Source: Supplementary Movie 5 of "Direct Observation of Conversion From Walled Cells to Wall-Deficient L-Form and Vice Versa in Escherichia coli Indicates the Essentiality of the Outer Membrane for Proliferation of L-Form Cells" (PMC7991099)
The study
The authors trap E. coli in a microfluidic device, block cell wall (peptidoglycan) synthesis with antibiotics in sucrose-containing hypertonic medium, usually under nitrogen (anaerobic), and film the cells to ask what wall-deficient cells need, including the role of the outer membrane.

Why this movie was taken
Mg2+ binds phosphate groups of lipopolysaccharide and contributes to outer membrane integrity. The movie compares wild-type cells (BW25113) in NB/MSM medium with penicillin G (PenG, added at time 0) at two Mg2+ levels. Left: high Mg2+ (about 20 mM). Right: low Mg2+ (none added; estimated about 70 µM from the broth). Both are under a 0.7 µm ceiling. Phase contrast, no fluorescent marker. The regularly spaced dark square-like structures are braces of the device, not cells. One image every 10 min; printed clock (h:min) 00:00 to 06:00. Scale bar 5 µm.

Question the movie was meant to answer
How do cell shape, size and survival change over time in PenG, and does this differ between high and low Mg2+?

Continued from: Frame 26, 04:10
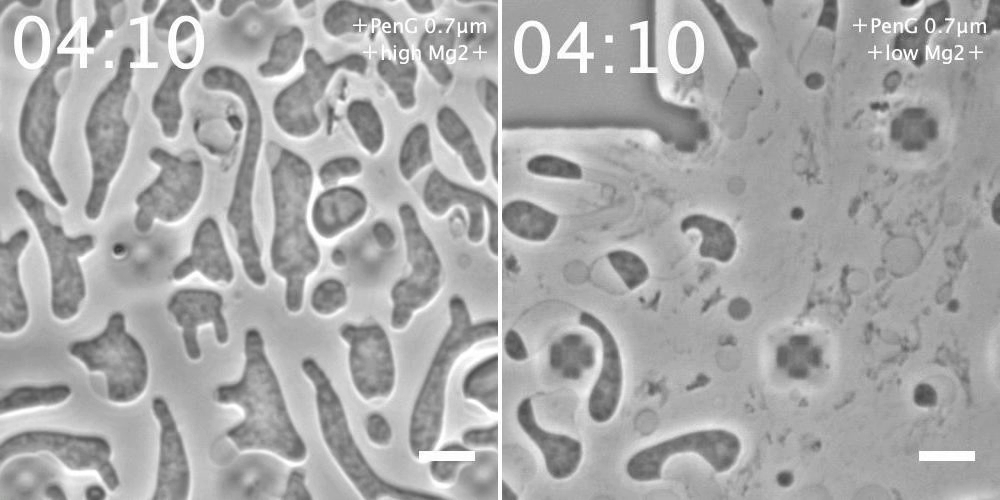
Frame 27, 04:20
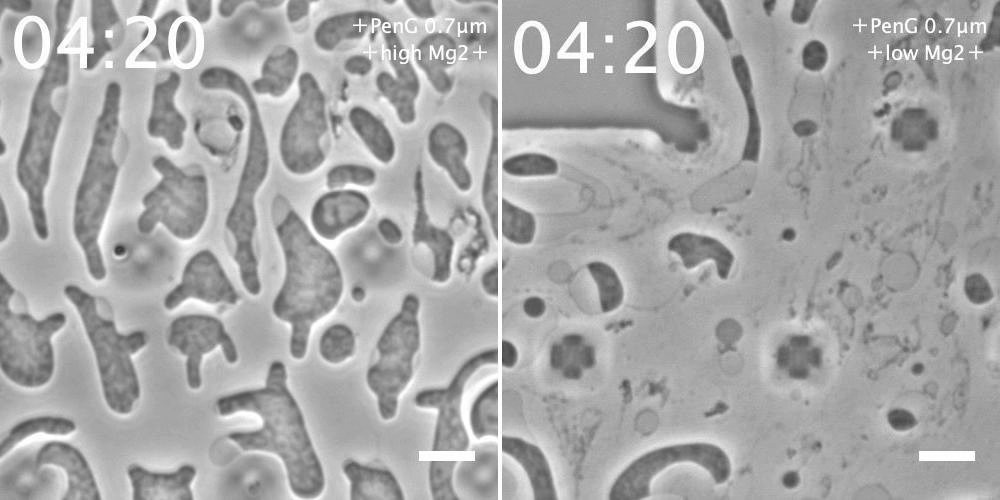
At high Mg2+, growing cytoplasm keeps inflating the poorly walled regions while old-wall remnants resist. The one-legged cell beside the brace goes from a strip about 4 µm wide to a teardrop nearly 6 µm across, yet its leg keeps rod width. Its trailing cytoplasm narrows away from a clear cap still enclosed by outer membrane, so spreading in front and separation behind occur together, probably as cytoplasm is redistributed forward. Near the brace, a cell with a thin drawn-out tail and large pocket now lies beside collapsed, vacuolated remains, suggesting that lysis continues even here; their parent cells are uncertain.

At low Mg2+, the cell by the device corner appears as a narrow strand behind its pale envelope, with a pale gap separating two dark segments. Stretching past the corner may have divided the cytoplasm inside a continuous envelope. Another envelope carries dark bodies at both ends as it moves inward, and the corner pair still shares its envelope. The crescent has gone from beside its brace, while its partner, the small oval, probably still sits at the field's edge. Fine granular debris lies where a neighbouring cell and its bubble were, so lysis is likelier than transport, though it was not caught.

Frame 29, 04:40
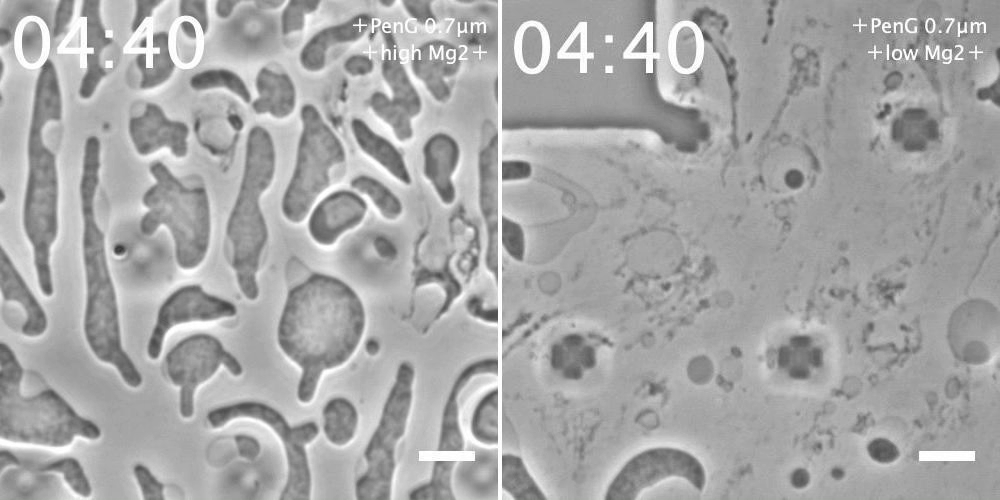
At high Mg2+, two fates diverge. The one-legged cell keeps growing: its trailing cytoplasm withdraws into a nearly round body that widens from about 6 to 7.5 µm, while its leg keeps rod width and its clear cap persists. Membrane tension probably rounds the poorly walled part; the paler centre may be a thinner, diluted region or an internal compartment. The long hooked cell, still continuous at 04:30, is two dark pieces by 04:40, a short arc left behind and a straight body. It parts near a bend around older remains, again favouring snagging and pull. The tailed cell instead enlarges its pocket by 04:30, then collapses to debris and a vesicle, confirming lysis here.

At low Mg2+, the strand, half-moon and hooked cells vanish by 04:30. A pale, empty round envelope amid granular debris lies near where the last two sat, so some probably lysed, though transport remains possible. One large round envelope holds only a small, compact cytoplasm; the arched cell stays dark, so survival continues in a few.

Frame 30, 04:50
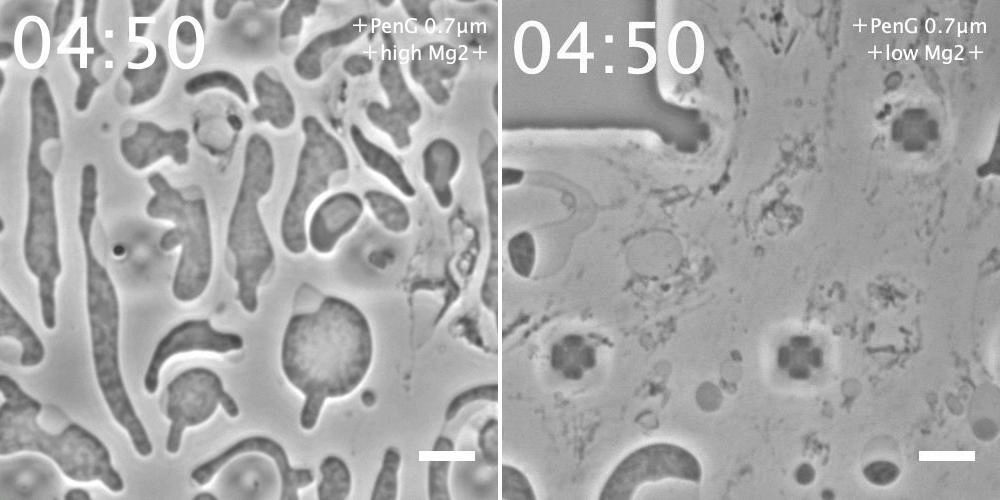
At high Mg2+, the wall-poor cells keep growing and rounding, while the inner membrane retreats further in a few patches. The one-legged cell, now about 8 µm across, enlarges only slightly, but its paler centre broadens and the cytoplasm caves in beneath its clear cap, so its outer membrane stays lifted there. The comb-shaped cell of 04:10 rounds between its two unchanged legs, again separating a pliable body from old-wall remnants. A broad cell with several short arms narrows and lengthens as it slides past the brace, with one arm curling behind it, but remains continuous. Just behind the spindle cell's leg, small blisters become clearer on both flanks, perhaps where remaining wall ends.

At low Mg2+, the compact oval cell is now a dark cap beneath a clear bubble, so envelope separation still occurs among survivors. The large round envelope with its small, compact cytoplasm is gone, and granular debris lies nearby; lysis is likely, but drifting debris prevents certainty. The arched cell stays dark. The pair that divided at the device corner by 03:30 survives too: two dark bodies still lie at the ends of one broad, pale envelope, 80 minutes after their cytoplasm separated.

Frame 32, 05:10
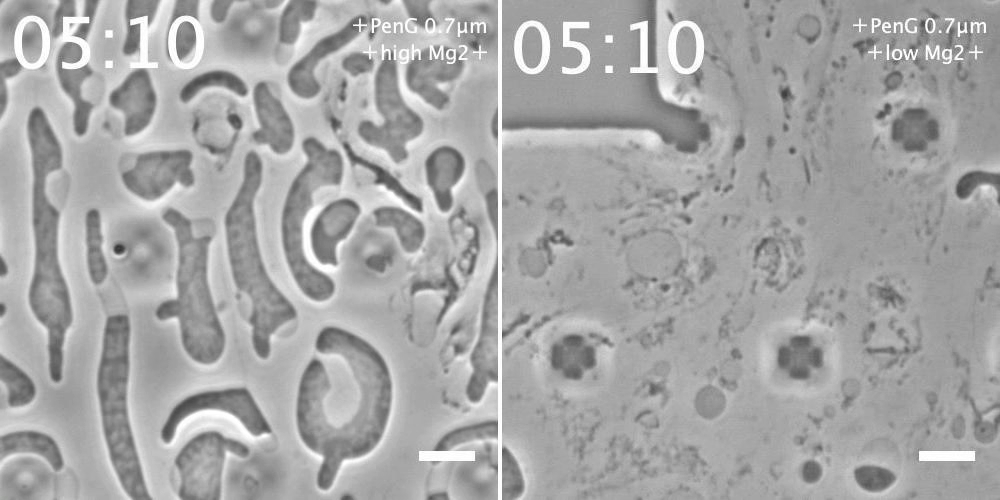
At high Mg2+, the inner membrane folds deep into the one-legged cell. Its clear cap becomes an internal cavity by 05:10, leaving dark cytoplasm as a nearly closed C. The cavity opens into the former pale centre, which may have been a thin, easily indented region. Because the cap no longer protrudes, periplasmic fluid probably moved inward; the narrow mouth could eventually seal off an internal vacuole, but this is not seen.

The long cell beside the brace loses cytoplasmic continuity by 05:00. A rod-width piece and a broader, square-ended body separate, yet pale outlines still bridge them: at high Mg2+ too, cytoplasm can divide inside a shared outer membrane, probably by stretching. The spindle cell's blisters widen into pockets, while a dark cell near the older debris collapses to a thin streak, probably lysed.

At low Mg2+, lysis removes two long-lived survivors between 05:00 and 05:10. The arched cell is replaced by granular debris covering the place where it sat. The corner pair's shared envelope disappears, leaving dark clumps and a grey, shrunken remnant of one body, so loss of that common outer membrane and of the cytoplasm came within ten minutes of each other. The oval cell instead grows, its cytoplasm enlarging by about a fifth since 04:50 beneath a persistent clear bubble.

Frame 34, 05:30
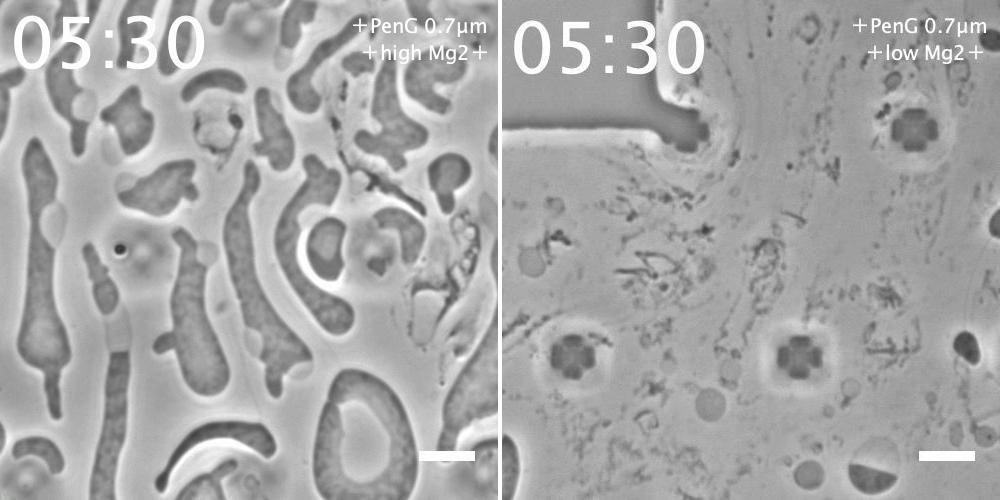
At high Mg2+, the one-legged cell appears to enclose its fluid-filled cavity. The lips of its C-shaped cytoplasm meet by 05:20, and by 05:30 only a notch and a thin seam mark the mouth. The cavity widens from about 3 to 4.5 µm while the cell reaches roughly 9.5 µm, so growth and inward fluid accumulation probably continue together. If the inner membrane fused, this is now a vacuole of periplasmic origin, but touching lips would look the same. A smaller, darker cell at the other brace also keeps a paler centre ringed by cytoplasm, perhaps a second internal compartment.

The separated long cell keeps its bridging envelope, while its rod-width piece bulges near the bridge, perhaps where old wall gave way. The cell that slid past the brace lengthens to about 15 µm, keeping its side leg and a rounder bubble.

At low Mg2+, a small dark round cell pales and enlarges by 05:20, consistent with its membrane becoming leaky while its envelope remains intact. The large empty envelope is replaced by debris by 05:30. The oval cell keeps its clear bubble, and its cytoplasm, now a flat-faced half, expands from about 6 to 7.3 µm² in 20 minutes, so this survivor grows despite its lifted outer membrane.

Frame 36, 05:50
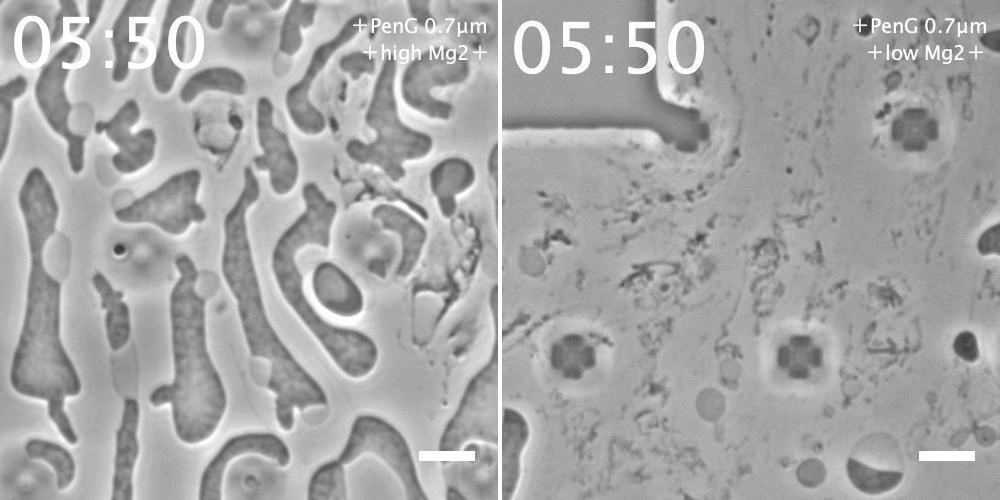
At high Mg2+, the wall-poor cells are still growing nearly six hours into PenG. The cell that slid past the brace lengthens from about 15 to 17 µm and swells at its leading end, while its side leg keeps rod width. A vacuole in the one-legged cell remains unproven: the seam where its lips meet persists as the cell is carried out of view, which favours contact without membrane fusion. The split long cell's bridging envelope stretches from about 3 to 4.5 µm, and its trailing piece and leading body draw further apart; the latter narrows. The small polygonal cell develops deep notches, first on one side, then on both, so its cytoplasm is reshaping but has not divided.

At low Mg2+, the oval survivor keeps growing. Its cytoplasm expands from about 7.3 to 8.6 µm² without darkening, spreading into a longer half-disc with a slightly concave face while its round envelope enlarges with it. Both membranes therefore still extend, so scarce Mg2+ does not stop growth in every cell. A compact dark neighbour hardly changes in size. Pale, empty-looking envelopes barely change, showing no recovery.

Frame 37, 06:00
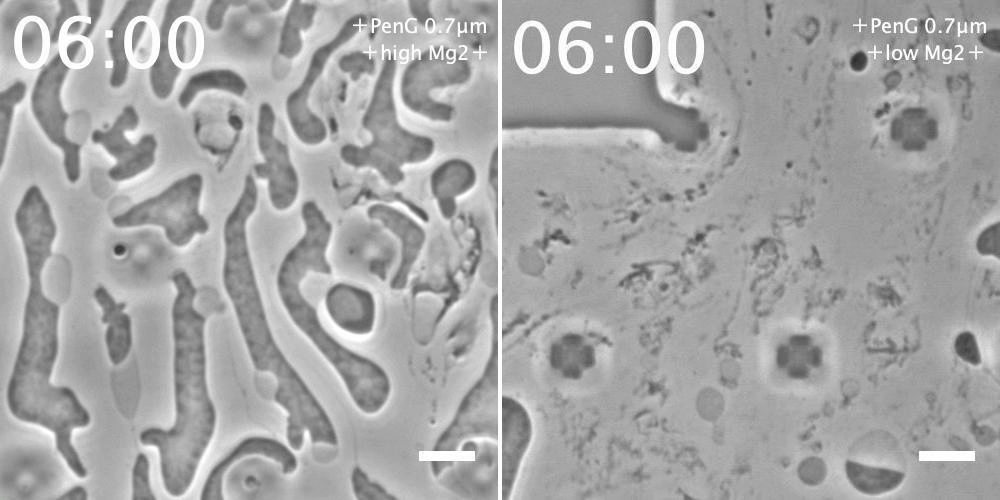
At high Mg2+, the wall-poor cells remain alive-looking and extensible. The cell that slid past the brace lengthens from about 17 to 20 µm while its swollen leading end narrows, so much of this jump is probably stretching by the advancing colony on top of growth; its leg keeps rod width. The split long cell's bridging envelope now tapers to a point behind the leading body, with a roughly 3 µm gap. The shared outer membrane has therefore probably broken or thinned to a tether, completing division by pulling, though its leading half is leaving view. The notched small cell remains continuous.

At low Mg2+, the oval survivor still grows, its cytoplasm reaching about 9.3 µm² under a round envelope, nearly double its size at 04:50. Empty envelopes and debris show no recovery. A compact dark body that was at the field's edge at 05:50 has moved in near the top brace.

After six hours, envelope separation and lysis occur at both levels, but high Mg2+ sustains many enlarging cells and low Mg2+ leaves few, at least one of them growing. This fits outer-membrane stabilisation, although cell transport and the single field at each level prevent survival rates being calculated.

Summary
Peptidoglycan gives E. coli its rod shape and, tethered to the outer membrane, bears turgor. PenG blocks its cross-linking, so growth and hydrolases open it from within, while sucrose reduces the bursting pressure. Cells began as dark, walled rods (00:00) and kept growing through 01:00. Cytoplasm then bulged through local wall failures from about 01:00–01:10 at low Mg2+ and 01:20–01:30 at high Mg2+, and some cells lysed on both sides.

From about 02:00, low-Mg2+ envelopes lifted into large clear bubbles, probably swollen periplasm under detached outer membrane, and by 03:00 nearly every cell had one. High-Mg2+ cytoplasm mostly filled its envelope, forming broad bodies with rod-width arms, probably old wall. These cells grew, bent around braces and sometimes split (03:00–05:00), several probably by snagging and pulling. Their clear pockets grew later. At low Mg2+, the area covered by dark cells peaked near 220 µm² around 03:00, more than halved by 04:00 and fell to about 40 µm² by 05:10, leaving empty envelopes and debris. Yet one low-Mg2+ survivor nearly doubled its cytoplasm between 04:50 and 06:00. At 06:00 many high-Mg2+ cells remained dark and large.

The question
The movie answers this partly. Shape differs clearly: at 03:00 low-Mg2+ cells carry large bubbles against indented cytoplasm, whereas high-Mg2+ cells are broad, with small pockets. Size also diverges: the larger high-Mg2+ cells span roughly 10–20 µm by 06:00, although stretching contributes to their length. Survival appears better at high Mg2+: 04:40 and 06:00 show many dark cells there, but few among debris at low Mg2+. This supports Mg2+ stabilising the outer membrane, but slower inner-membrane growth could also enlarge the periplasm: in related spheroplasts it forms when the outer membrane expands faster [PMC7264237]. Lysis and separation occur at both levels, cells move in and out of view, starting cells differed in shape, and there is one field per condition. Survival rates, viability and mechanism therefore remain unresolved.

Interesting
First, cytoplasm can apparently divide inside a shared outer membrane (low Mg2+, 03:20–05:00; high Mg2+, 05:00–06:00). One low-Mg2+ pair shared its envelope for about 90 minutes before lysing. Losing wall may uncouple the two membranes' division. Confidence is moderate to good; label both membranes, bleach one cytoplasmic half to test continuity, and compare cells with FtsZ depleted.

Second, rod-width arms persist for hours while bodies deform (03:50, 06:00), suggesting that old wall survives as stiff patches and that PenG does not remove it evenly. Confidence is fairly high for persistence, moderate for cause; pulse-label peptidoglycan with a fluorescent D-amino acid before PenG, then try dissolving the arms with a wall hydrolase that can reach the periplasm.

Third, one high-Mg2+ cell folds its clear cap into a nearly enclosed cavity (05:10–05:30), and another holds pale internal compartments from 03:50. This might be how wall-deficient cells form internal vacuoles from periplasm; vacuole membranes of enlarged E. coli protoplasts carry plasma-membrane but no detected outer-membrane proteins [PMC7264237], as infolding of the inner membrane would predict. Confidence is low, because a seam persisted and fusion was not seen; image a periplasmic fluorescent protein and inner-membrane marker in three dimensions, then bleach the cavity to test whether it is sealed.

